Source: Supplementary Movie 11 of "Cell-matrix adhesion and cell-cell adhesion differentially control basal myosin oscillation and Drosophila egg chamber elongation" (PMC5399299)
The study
The authors examine how cell–matrix and cell–cell adhesions relate to the periodic activity of non-muscle myosin II (MyoII) at the basal side of follicle cells, the epithelium around the Drosophila egg chamber, using genetic changes and optogenetics.

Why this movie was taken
It is the test condition of an optogenetic experiment; a matching movie without LARIAT is the control. Follicle cells in a dissected, live-cultured egg chamber express LARIAT, a tool designed to trap GFP-tagged proteins in complexes under blue light. The 488 nm laser both images GFP and activates LARIAT, in pulses every 30 s. Confocal view near the basal surface, centred on one representative cell. Three panels of the same field: left, merge of β-Integrin-GFP (green, cell–matrix adhesion protein) and MyoII-mCherry (red); middle, Integrin alone in grey; right, MyoII alone in grey. 61 frames, 30 s apart, clock 0' to 30' (minutes). Scale bar 5 µm.

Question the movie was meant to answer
During blue-light illumination with LARIAT, do the distribution of β-Integrin and the level, pattern or dynamics of basal MyoII change, and if so how and when?

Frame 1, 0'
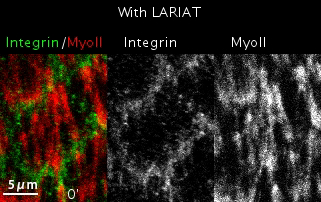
This is the basal side of the follicular epithelium, where each cell rests on the basement membrane enclosing the egg chamber. From other work, parallel actin bundles cross this surface, and MyoII pulls on them in pulses lasting several minutes in mid-oogenesis, squeezing the chamber around its circumference and helping it elongate. β-Integrin, paired with an α subunit, binds matrix outside the cell and connects through talin and other adaptors to actin inside, so contractile force reaches the matrix. LARIAT should cross-link β-Integrin-GFP into clusters under blue light, probably disturbing adhesion and testing whether basal MyoII depends on it.

At the start, β-Integrin forms a broad, patchy band around the central cell's margin, with only sparse puncta across its interior. MyoII already fills much of that interior as roughly parallel, uneven streaks, densest toward the two ends of the cell, and neighbouring cells carry similarly aligned streaks. The actomyosin array is therefore assembled and probably under tension, with adhesions placed where its bundles could anchor. No large integrin aggregates stand out, as expected at the first recorded light pulse. One frame cannot show whether this cell's MyoII is rising, peaking or falling, so this is a baseline only.

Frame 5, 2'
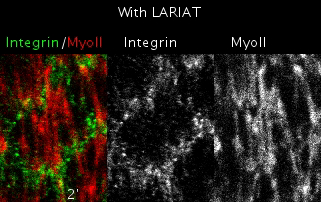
Β-Integrin is beginning to gather into clusters: by 2' the diffuse band around the central cell has become grainier, with brighter puncta separated by dimmer gaps, most clearly at the cell's side corner and along its lower margin. This built up over several light pulses without the band leaving the cell edge, so LARIAT is probably cross-linking integrin where it already sits. Ordinary adhesion turnover could contribute, and the frames cannot show whether clustered integrin still holds matrix or talin.

MyoII has redistributed more than it has been lost. The dense patches near the central cell's two ends have softened, a patch in its interior strengthened around 1' to 1.5' and then partly faded, and the neighbour's MyoII-rich end has broken into looser streaks. The bundles keep their alignment. Motors exchanging on and off standing actin bundles could explain this within minutes, as normal pulsing does, so an adhesion effect on MyoII is not yet evident.

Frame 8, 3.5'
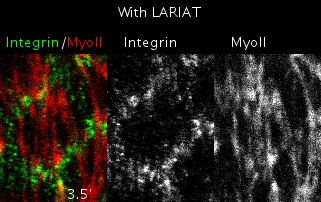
The central cell is losing MyoII from the middle of its basal array while keeping it in foci nearer the ends. Between 2' and 3.5' the mid-cell patch fades and the broad sheet thins into separate strands with dark gaps. The dense lower end, which softened by 2', regathers by 3' as a compact focus beside the integrin-rich lower margin and persists, and patches remain toward the opposite end. MyoII has probably dissociated from some bundles and gathered or been retained on others. The strands stay aligned, so the array has not collapsed. The falling phase of a normal pulse could look the same, and neighbours still carry strong MyoII streaks, so weakened adhesion is not yet the better explanation.

β-Integrin continues to coarsen: clusters at the side corner, along the lower margin and on the opposite upper margin are more compact, with clearer gaps between them. They remain at the cell edge, strengthening the case for LARIAT cross-linking integrin in place, though whether these clusters still transmit force is unknown.

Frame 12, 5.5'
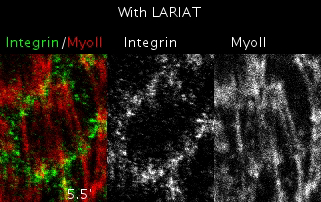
The central cell is still losing basal MyoII, now from its margin focus as well as its middle. The regathered focus beside the integrin-rich lower margin is strongest at 4' to 4.5', then fades and spreads by 5.5', so it too was a short-lived accumulation. The interior has lost about half of the MyoII it held at its maximum near 1' and is now mostly faint haze, with MyoII left as thin aligned strands along the cell's sides and patches near its ends. Motors have probably come off many bundles while part of the actin scaffold persists. Meanwhile the neighbour beyond the upper margin gains a broad MyoII patch, so cells are not declining together. That fits asynchronous pulsing as well as an uneven LARIAT response.

β-Integrin remains at the cell edge, now as a narrower chain of puncta around a nearly empty interior. The coarsening that began with the first light pulses has levelled off since about 4', while individual clusters keep breaking and re-forming, so LARIAT's clustering may already be near its steady state. Because the integrin signal is shown at a constant overall brightness, net loss of adhesions cannot be judged.

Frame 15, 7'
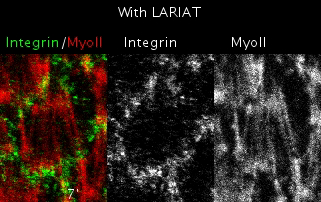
The central cell has stopped losing basal MyoII and is reloading parts of its array. At 5.5' its interior was mostly haze; by 6.5' to 7' fine parallel strands cross it again, though dimly. MyoII also spreads into a band just inside the integrin-rich lower margin, and the side strand thickens at its lower end into a foot that persists from 6.5'. The patch near the upper end softens over the same minutes, so this is partly redistribution. New motors are probably binding bundles that stayed in place, which argues against the earlier decline being simple, irreversible detachment. A trough between normal pulses would look much the same. The neighbour beyond the lower margin also gains MyoII.

β-Integrin stays at the cell edge, brightest in the cluster on the lower margin, while the upper margin now holds separate clumps with wider gaps. MyoII is returning beside clustered integrin, so clustering has not yet blocked its recruitment there; whether those adhesions bear load remains unknown.

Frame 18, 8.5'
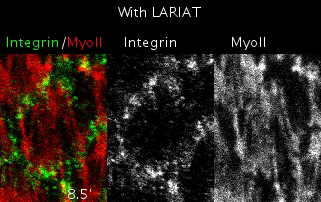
The central cell continues to reload its basal array, and MyoII is now spreading lengthwise from the end bands into the middle. At 7' MyoII sat mainly in a band near the upper end and another inside the lower margin. By 8' both bands have loosened, and by 8.5' moderate, grainy MyoII fills much of the interior, with streaks reaching up toward the integrin clumps at the upper tip. The foot of one side strand becomes more compact, and the opposite strand gains a similar thickening near its lower end. Motors are probably binding along standing bundles again, strengthening the reading of recovery, though MyoII remains diffuse and some dark gaps persist. This could be the rising phase of a pulse; whether it will peak normally is unknown.

β-Integrin still outlines the cell, but its chain along the lower side margin thins while the clusters at the upper and lower margins persist. Integrin is therefore becoming less evenly spread, without yet preventing MyoII's return.

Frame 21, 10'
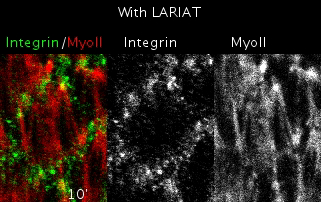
The central cell reaches a second, lower MyoII maximum while concentrating motors at the anchoring ends of its bundles. Its basal MyoII peaks at about 9.5', some 8.5 minutes after the first maximum near 1' and at roughly five-sixths of that level, so it has completed one slow cycle; control follicle cells in other work favour about 6.6 minutes (PMC4759631). By 9' a compact MyoII focus forms at the upper tip, where one side strand meets the interior streaks, and it persists to 10'. The integrin there gathers into a brighter cluster touching it over the same minutes. The same strand's lower foot also tightens near the side-corner integrin, while the opposite strand's foot softens by 10'. Converging bundles, local motor recruitment or slippage toward an anchor could each build such foci. The contact suggests that clustered integrin still couples to actomyosin, but does not show that it bears load.

The interior keeps moderate, aligned MyoII at this maximum. MyoII inside the lower margin thins, though a scan-line discontinuity there limits that reading.

Integrin puncta again link the lower margin to the side corner, so the thinning noted at 8.5' was temporary, while the lower cluster breaks into smaller puncta.

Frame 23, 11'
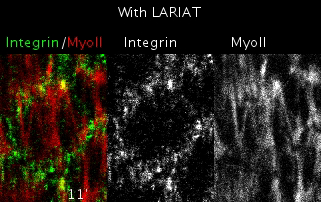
The central cell is thinning its basal MyoII again as its second, lower maximum passes. At 10' moderate MyoII still filled much of the interior; by 10.5' it separates into strands with darker gaps, and by 11' two fine strands converge in a V at one side while a thicker cord runs lengthwise through the middle. MyoII has probably left the spaces between bundles faster than the bundles themselves, making the surviving scaffold easier to see. It also remains in a band near the upper end. The neighbour beyond the upper margin loses its broad patch too, and MyoII falls by a similar fraction across the whole field within a minute as both markers become sharper, so a slight focal shift probably contributes; the falling phase of a pulse remains possible.

The two ends of the side strand now behave differently. The upper-tip MyoII focus persists, overlapping a tight integrin cluster, while the foot at the side corner dims by 11'. Integrin there shows no matching drop, so a motor focus can be lost while the adhesion cluster beside it stays. Elsewhere integrin still outlines the cell.

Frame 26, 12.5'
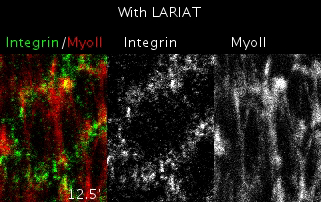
The central cell is collecting its remaining basal MyoII into one thick cord with a growing focus at the upper tip, while the rest of the array empties. The tip focus brightens and enlarges from 11' to a rounded mass at 12.5', and a smaller focus forms by 11.5' and persists where the cord reaches the lower integrin margin. Meanwhile the haze between bundles clears, one arm of the V shrinks to a short remnant, and the side strand leaving the tip fades. Motors may be sliding toward the anchors, or bundles may be losing tension or attachment and shortening into the focus; local recruitment with loss elsewhere could look similar. In other work these basal bundles contract along their length but their network does not flow (PMC7961075), which makes long-range sliding the less likely reading. A neighbour beside the side margin brightens as well, but only modestly, because part of its patch simply comes into view when the field shifts by half a micrometre at 12.5'; it is weak evidence against a focal change.

β-Integrin does not grow further with the tip focus: its cluster stays in place under the MyoII mass at about the same brightness. Motor level at this anchor therefore rises without more visible integrin, although integrin still outlines the cell.

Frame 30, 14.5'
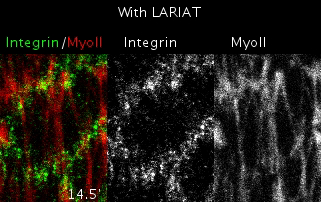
The central cell is dispersing the MyoII it had concentrated at its anchors. The rounded tip focus stays strong at 13', then dims and narrows until, by 14.5', it is an elongated apex from which two strands diverge. The smaller focus near the lower margin stretches along the cord by 13' and is lost soon after, while the cord itself dims and loosens. The side strand leaving the tip is visible again, so the tip focus was not a permanent collapse of that bundle, making the detachment suggested at 12.5' less likely. Motor release, or spreading back along standing bundles, fits better. The interior has not refilled, so this is not yet a new pulse.

The neighbour beyond the upper margin regains a broad MyoII patch from 13.5', after losing one by 11', consistent with its own asynchronous cycle.

β-Integrin keeps its tip cluster as MyoII there falls, and a second upper-margin cluster brightens. The chain along the lower side margin tightens, so the MyoII decline again occurs without visible integrin loss.

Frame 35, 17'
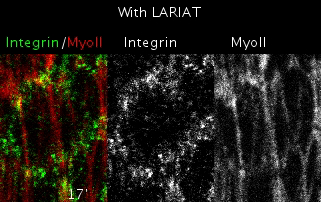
The central cell is still in a low-MyoII phase, with its remaining motors confined to a few long bundles. MyoII briefly broadens around the central cord and its lower end at 15', then clears, leaving by 17' a narrower strand that lines up with the neighbour's bright strand across the upper margin. The tip apex and the side strand leaving it keep fading. The strand on the opposite side instead brightens, first at its upper end, and gains a node at the lower margin from 15.5'. Both ends overlap integrin, so this bundle is probably still anchored, though its tension is unknown. Motor release with selective retention fits better than general detachment; a pulse trough remains possible.

β-Integrin's tip cluster disperses by about 16', after MyoII began falling there, so integrin loss did not trigger that decline; falling tension may have destabilised the adhesion. The lower side chain also loosens by 17', while the main upper-margin cluster persists.

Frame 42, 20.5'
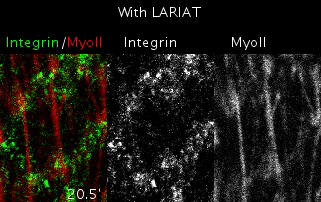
The central cell still has not started a new basal pulse; instead it is holding its MyoII on two long bundles. Its basal MyoII reaches its lowest level around 19' to 20', little more than a third of the early maximum. The cord thickens and brightens along its upper half from 19', and by 20' to 20.5' a short branch joins it there. The opposite side strand stays thin and continuous while its lower node blends into it. Motors are probably loading onto surviving bundles, and the fork suggests bundles merging. More than 10 minutes have passed since the last maximum, near 9.5', longer than the roughly 6.6-minute cycle of control cells in other work (PMC4759631), so a simple trough is becoming less convincing, though one cell cannot settle this. MyoII outside this cell is down by about half from its own peak near 8', so the decline is not confined to it; shared LARIAT exposure, bleaching or focus could each contribute.

β-Integrin at the margin becomes fainter relative to the rest of the field from about 17', the first sign that it is spreading or being lost there, although bleaching could look alike. Between 18' and 19' the MyoII overlapping the main upper-margin integrin cluster disappears as that cluster splits into clumps, too closely together to order. By 20.5' integrin also loosens at the side strand's upper end but keeps a compact spot at the lower margin, while MyoII widens at the cord's lower end.

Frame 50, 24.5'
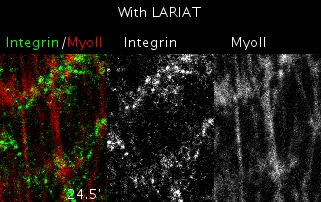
The central cell is still not refilling its basal array; it briefly gathers MyoII at the lower anchoring end of the cord, then lets it go. A broad focus builds there from 21', is strongest around 22' to 22.5', and by 24' has loosened into a narrower end with a short arm along the lower margin. Like the tip focus at 12.5', it lasts only minutes, so local recruitment and release fit better than a bundle permanently collapsing. The cord itself persists. A faint extra strand appears beside it at 22' and soon fades, while the fork stays open and dims, weakening the idea that those bundles were merging.

β-Integrin does not increase with the focus. It tightens into a beaded chain along the upper margin, while the compact lower-margin clusters scatter into dimmer puncta and the lower side chain thins. Adhesions are probably redistributing unevenly. The neighbour beyond the upper margin regains a broad MyoII band by 24', so tissue nearby can still load motors under the same illumination.

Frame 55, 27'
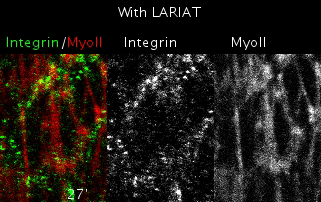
The central cell is reloading basal MyoII, mostly around its anchoring margins instead of across the whole array. The lower end of the cord refills by 26' into a broad cup. Its arm extends along the integrin-lined lower side margin, ending in a node that appears at 26.5' and sharpens by 27'. By then the upper fork has a compact focus too, and a fine strand links it to the node while the cord widens. Motors are probably loading onto a faint existing bundle, though new bundle assembly is possible. The prolonged low phase noted at 20.5' is therefore at least partly reversible, but much of the interior stays sparse, so this is not yet a full pulse.

β-Integrin along the upper margin thickens around 26' to 26.5', then loosens, while the side chain breaks into dimmer puncta by 27' as MyoII rises beside it. Recruitment again does not require brighter integrin. The neighbour beyond the side corner also gains a MyoII focus there, and the upper neighbour's band shifts toward the cord, so activity remains uneven between cells.

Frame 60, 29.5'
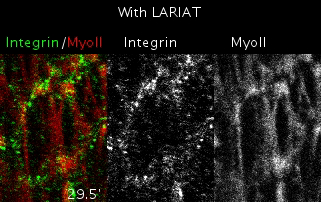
The central cell is drawing its reloaded MyoII toward the two ends of its bundles instead of building a full basal pulse. The small focus at the upper fork enlarges from 27.5' into a compact mass by 29', while the broad cup at the lower end loosens and then tightens into a second focus by 28.5'. The cord between them dims slightly, and by 29' two strands join both foci around a MyoII-poor slit. Motors are probably being recruited or pulled toward anchored ends, leaving the interior sparse.

The side node that sharpened by 27' spreads into haze within 30 s, so it was not a stable new anchor. The upper neighbour's band also shrinks, leaving a MyoII arc along the upper integrin chain.

β-Integrin still outlines the cell: the upper chain persists, and the lower side chain blurs, then shows discrete puncta again by 29'. Yet the outline stands out less from the interior than it did in the first quarter of the movie. Integrin at the edge has been remodelled, and some loss or spreading is possible; bleaching could also lower the contrast. This cell's reload has held at just over half of its first maximum, and it has shown no strong, cell-wide pulse since about 10'.

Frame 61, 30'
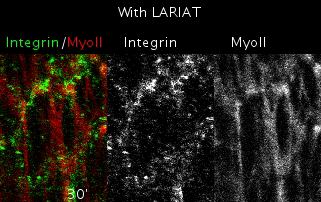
The central cell is letting go of the MyoII focus at the lower end of its cord while the upper focus persists, so the two ends are not locked together. Between 29.5' and 30' the lower mass softens into a diffuse cup, and the upper one flattens sideways along the integrin-lined margin. The two strands around the MyoII-poor slit remain, and the cord looks slightly fuller. Motors have probably spread back along standing bundles, though one 30 s step cannot separate this from local release. The opposite side strand stays thin and continuous.

β-Integrin holds two upper clusters next to MyoII, with scattered puncta elsewhere around the edge. After 30' of illumination, this cell has kept aligned bundles and an integrin outline, fainter against its interior than early on, while its early broad MyoII array has given way to a sparse one with short-lived foci, at a little over half its first maximum. The matching cell without LARIAT refills a broad basal MyoII patch to the same level about every 9 minutes for 20 minutes. The contrast fits integrin clustering disturbing basal pulsing, but one cell of each kind cannot exclude natural variation.

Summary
Follicle cells squeeze the egg chamber through parallel basal actomyosin bundles; integrin adhesions connect those bundles to the basement membrane. At 0', the central cell carried a broad, streaked MyoII array inside a diffuse integrin margin. Integrin grew clumpier from the first minutes until about 4', then kept remodelling, with clusters forming, splitting and dispersing.

Basal MyoII peaked near 1', fell to about two thirds by 5', and rose to a second, lower maximum near 9.5' (roughly five-sixths of the first). It then fell to little more than a third by 19' to 20'. Through this low phase motors stayed mainly on a few long strands and in short-lived foci at bundle ends (12.5', about 22', later 29'). A second, incomplete reload began around 26' and reached about 60% of the first maximum. Neighbours also lost and regained MyoII, often out of step, but MyoII outside this cell declined as well. Probably motors exchanged on a persistent actin scaffold, which was not itself labelled; whether the adhesions bore load is unknown.

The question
Largely yes for what changes, only partly for why. β-Integrin goes from a fairly diffuse marginal band (0') to separated clusters, with most of the coarsening over by 4'. Its overall brightness is displayed as constant, so absolute loss cannot be read; relative to the interior, the margin fades from about 17', by spreading, loss or bleaching. Basal MyoII completes one slow cycle (maxima near 1' and 9.5'), then loses strong cell-wide pulses, with sparse strands and brief local foci instead. The reload near 27' shows that bleaching alone cannot explain this.

In the matching cell without LARIAT, a broad MyoII patch returns to the same level at about 2', 11' and 19.5', and integrin is clumpy from the start but becomes less so. Clumps by themselves are therefore not LARIAT's signature; the increase in clumping and the failing MyoII refill are what differ. In other work, follicle cells lacking integrin have about 40% less basal myosin and more irregular pulses (PMC7263567). Together this fits integrin clustering disturbing pulsing, but one cell of each kind cannot establish cause, and cells must be quantified in number.

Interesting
First, MyoII gathers at bundle ends for minutes (12.5', about 22', 29') without further integrin growth during those rises, although the tip's integrin cluster had formed together with MyoII at 9' to 10'. This could be local recruitment or slippage of bundles towards anchors. Normally ROCK appears at the basal cell edge and spreads inward about a minute ahead of MyoII (PMC5865161); one guess is that here activation reaches the edge but fails to spread. Imaging ROCK, F-actin and MyoII together, with laser cuts, could separate these.

Second, a thin strand along one side of the cell persists from 12.5' to 30' while the surrounding array empties. Some bundles may be more stable or better anchored, perhaps supported across cell borders, since the cord lined up with a neighbour's strand at 17'. Persistence is fairly sure, the reason a guess. Photobleaching recovery, talin imaging and cutting the neighbour's strand would test it.

Third, MyoII at the upper tip halved between 13' and 15', before the integrin there dispersed between 15' and 16'. Falling tension may destabilise adhesions, reversing the expected order. Confidence is low from one event. Cross-correlation across many adhesions and acute MyoII inhibition would test it.

